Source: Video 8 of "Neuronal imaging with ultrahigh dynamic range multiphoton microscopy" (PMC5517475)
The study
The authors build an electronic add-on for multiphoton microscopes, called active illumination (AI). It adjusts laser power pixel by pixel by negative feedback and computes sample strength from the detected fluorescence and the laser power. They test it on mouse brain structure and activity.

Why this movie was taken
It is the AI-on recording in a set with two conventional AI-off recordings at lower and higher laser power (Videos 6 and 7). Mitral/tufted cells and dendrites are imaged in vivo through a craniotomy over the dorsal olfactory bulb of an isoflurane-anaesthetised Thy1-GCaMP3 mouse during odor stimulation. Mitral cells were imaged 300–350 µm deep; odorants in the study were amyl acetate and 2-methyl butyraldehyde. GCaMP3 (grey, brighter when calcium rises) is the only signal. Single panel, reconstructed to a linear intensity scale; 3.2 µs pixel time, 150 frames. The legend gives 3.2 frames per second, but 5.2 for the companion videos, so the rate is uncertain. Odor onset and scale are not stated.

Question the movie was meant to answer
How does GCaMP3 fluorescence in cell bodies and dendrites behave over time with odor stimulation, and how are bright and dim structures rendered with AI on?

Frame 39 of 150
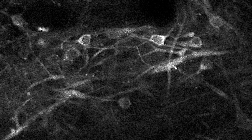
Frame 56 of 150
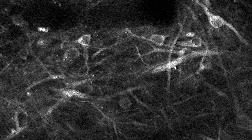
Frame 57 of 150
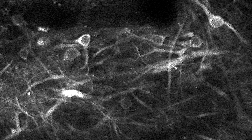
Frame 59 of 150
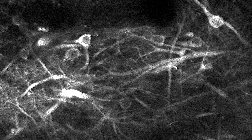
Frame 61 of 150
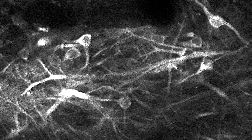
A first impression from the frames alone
Several separate processes go quiet together before the response and return together after it. Seen: the hook-shaped process is clear to about frame 35, weaker by 39–56, not distinguishable during the response, and clear again from about 115–120. The short rod is visible around 13–43, lost during the response, and back from about 108, ending brighter than it began. The far-edge soma is silent over a similar interval (43–116). The notes treat only the soma. Their decline starts before frame 53, so odor suppression alone does not explain it. Inference: either the processes share an input or belong to connected or related cells whose activity fell before the odor, or a slow reversible depth change removed and restored them. The brighter neuropil may also hide the rod and hook.

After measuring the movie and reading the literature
Quiet structures return separately, one overshooting, after odor response
In three recordings of one patch of a mouse's smell-processing brain region, a cell and two fine nerve processes are dim or hidden during the odor response but do not recover as a group, and one short process ends all three recordings brighter than it began.

The claim is that a hook-shaped process, a short rod and a far-edge soma with its dendrite fall quiet together before the odor response and return together after it. The parts are largely visible; the togetherness is not supported. Odor times are unmarked and there is no z-stack or blank trial, so causes are untested.

The far-edge neuron is clear. It bursts at rest with its dendrite, falls around frame 40 and resumes near frame 114 in Video 8. The rod has 24-32 counts of contrast at rest, 13 during the response and about 42 afterwards. The hook is weakest: its arm is unchanged to frame 46 and drops at about 52, next to response onset at 54, not at frame 35. Its return is faint, and another process lights up over its stem.

Videos 6 and 7 show the same field. All three structures have low contrast during the response, except the overlapped hook stem, but the early joint fall occurs in 0 of 3 recordings and a return of all three within five frames in 0 of 3. The rod returns before the soma in two (110 vs 114; 98 vs 108) and after it in one (124 vs 97). At rest the soma's bursts match its own dendrite in 3 of 3, the rod in 0 of 3 and the hook weakly in 1 of 3. Against me, slow undetrended recovery correlates between soma and rod in 2 of 3 (0.90, 0.75), and the Video 8 gap is only four frames, so some shared recovery is not excluded.

The soma's early quieting appears in 2 of 3 recordings. I infer ongoing bursting, then odor suppression; mitral cells burst asynchronously with neighbours (PMC4254087).

Masking is partly right. Neuropil beside the rod more than doubles, and the rod's loss is not convincing against nearby lines (fractions 0.05, 0.16, 0.042). The hook arm's raw signal falls in 1 of 3. A bright dot near the rod holds its contrast in Video 8 but clips during the response, and falls in Videos 6 and 7, so focus is only partly controlled.

What survives is the rod's overshoot, in 3 of 3. After realignment its contrast goes 35 to 55, 34 to 81 and 45 to 81 counts, a gain reached by at most 1.3% of other local peaks. This is one process, apparently in one animal. Rebound, late response and spontaneous activity remain open. Rebound after odor inhibition is published for juxtaglomerular neurons (PMC3578271).

The source paper plots falling cells in its other field (Fig. 5B) and does not mark or plot these structures. This is a modest case of a known kind.

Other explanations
NEUROPIL MASKING of rod and hook during the response (about 50% as a contributor, not exclusive of the others). For: neuropil beside the rod rises from ~48 to ~110; the rod's loss compared with random nearby lines gives fractions 0.05, 0.16, 0.042, not convincing; hook arm raw signal does not fall in main (73 to 77) or Video 6 (104 to 109). Against as the whole cause: hook arm raw signal falls in Video 7 (108 to 96) while its background rises (61 to 75); masking cannot give the overshoot or the soma's quieting. 
SHARED INPUT OR ONE CELL for rod, hook and soma (about 12%). For: all low in frames 60-90 in 3 of 3; slow correlations above. Against: different order in Video 6 and no consistent shared bursts. 
SLOW REVERSIBLE DEPTH CHANGE as the cause (about 8%). For: no z-stack. Against: structures recover at different times; bright dot ~8 px from the rod keeps 63-74 counts of contrast in main; peaks near the rod have median post/pre 0.97, 1.09, 0.95. Counter-evidence reported: the dot's contrast does fall in the response in Videos 6 and 7 (to 48-57 from 84-97, and 70 from ~89), with 70% and 32% of its pixels clipped (30% in main), so it is no clean focus control then. 
LATERAL DRIFT or CLIPPING for the overshoot (about 2%): survives realignment; drift near the rod <=0.45 px in main, <=0.15 in Videos 6 and 7; rod clipping <=3.8%, which would lower, not raise, it. 
BLEACHING: cannot produce a brighter ending.

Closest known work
NEAREST: PMC3578271 (opened at passages): two-photon calcium and cell-attached recordings of mouse juxtaglomerular neurons. Continuously active cells are silenced by odor and 4 of 7 fired above the prestimulus level after it ended, varying between trials; separate OFF cells. Same: quieting then overshoot. Differs: juxtaglomerular somata, marked odor, recovery soon after odor end. Left as new here: a late, lasting overshoot in one fine process of the mitral/tufted field, in 3 of 3 recordings, cause untested. 
PMC4254087 (opened at passages): rat mitral cells burst asynchronously even when adjacent; bears on the soma's early pause. Differs: electrical, urethane, bursts >100 s. 
PMC6597857 (opened at passages): cites suppression in about a third of mitral/tufted cells; detecting it depends on fluctuating baseline. PMC8059884 (opened at passages): suppressive calcium responses with glutamate suppression. PMC5719977 (opened at passages): Thy1-GCaMP3 mitral cells, adaptation to background odor; no rebound in the passages read. PMC4219419 (opened at passages): slow temporal modulation of mitral responses. PMC6397952 (one passage): increment/decrement cells. PMC5613225 (opened at passages): mitral responses after odor exposure; not a match.

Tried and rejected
Joint pre-odor decline: 0 of 3; rod and hook are flat to frame 46. Joint return: 0 of 3 within 5 frames for all three. Hook return by 115-120 in main: not confirmed by the arm trace. First correlation pass gave detrended soma-hook 0.54, 0.48, 0.47, soma-rod 0.54 and hook-rod 0.51 in main; omitting the first 7 frames, where traces start low, and tighter detrending with a shift test gave the lower values above, so these depend on the method. Large lower-left dendrite: correlates with the soma in main (0.52) but not Videos 6 or 7 (0.23, 0.19), and the triangular soma does too in main only (0.49). Rod disappearance as proven suppression: not shown. A branched cell seen on only at the end of Video 7 was not pursued. My earlier statement that structures follow a repeating order is withdrawn: the order is not constant.

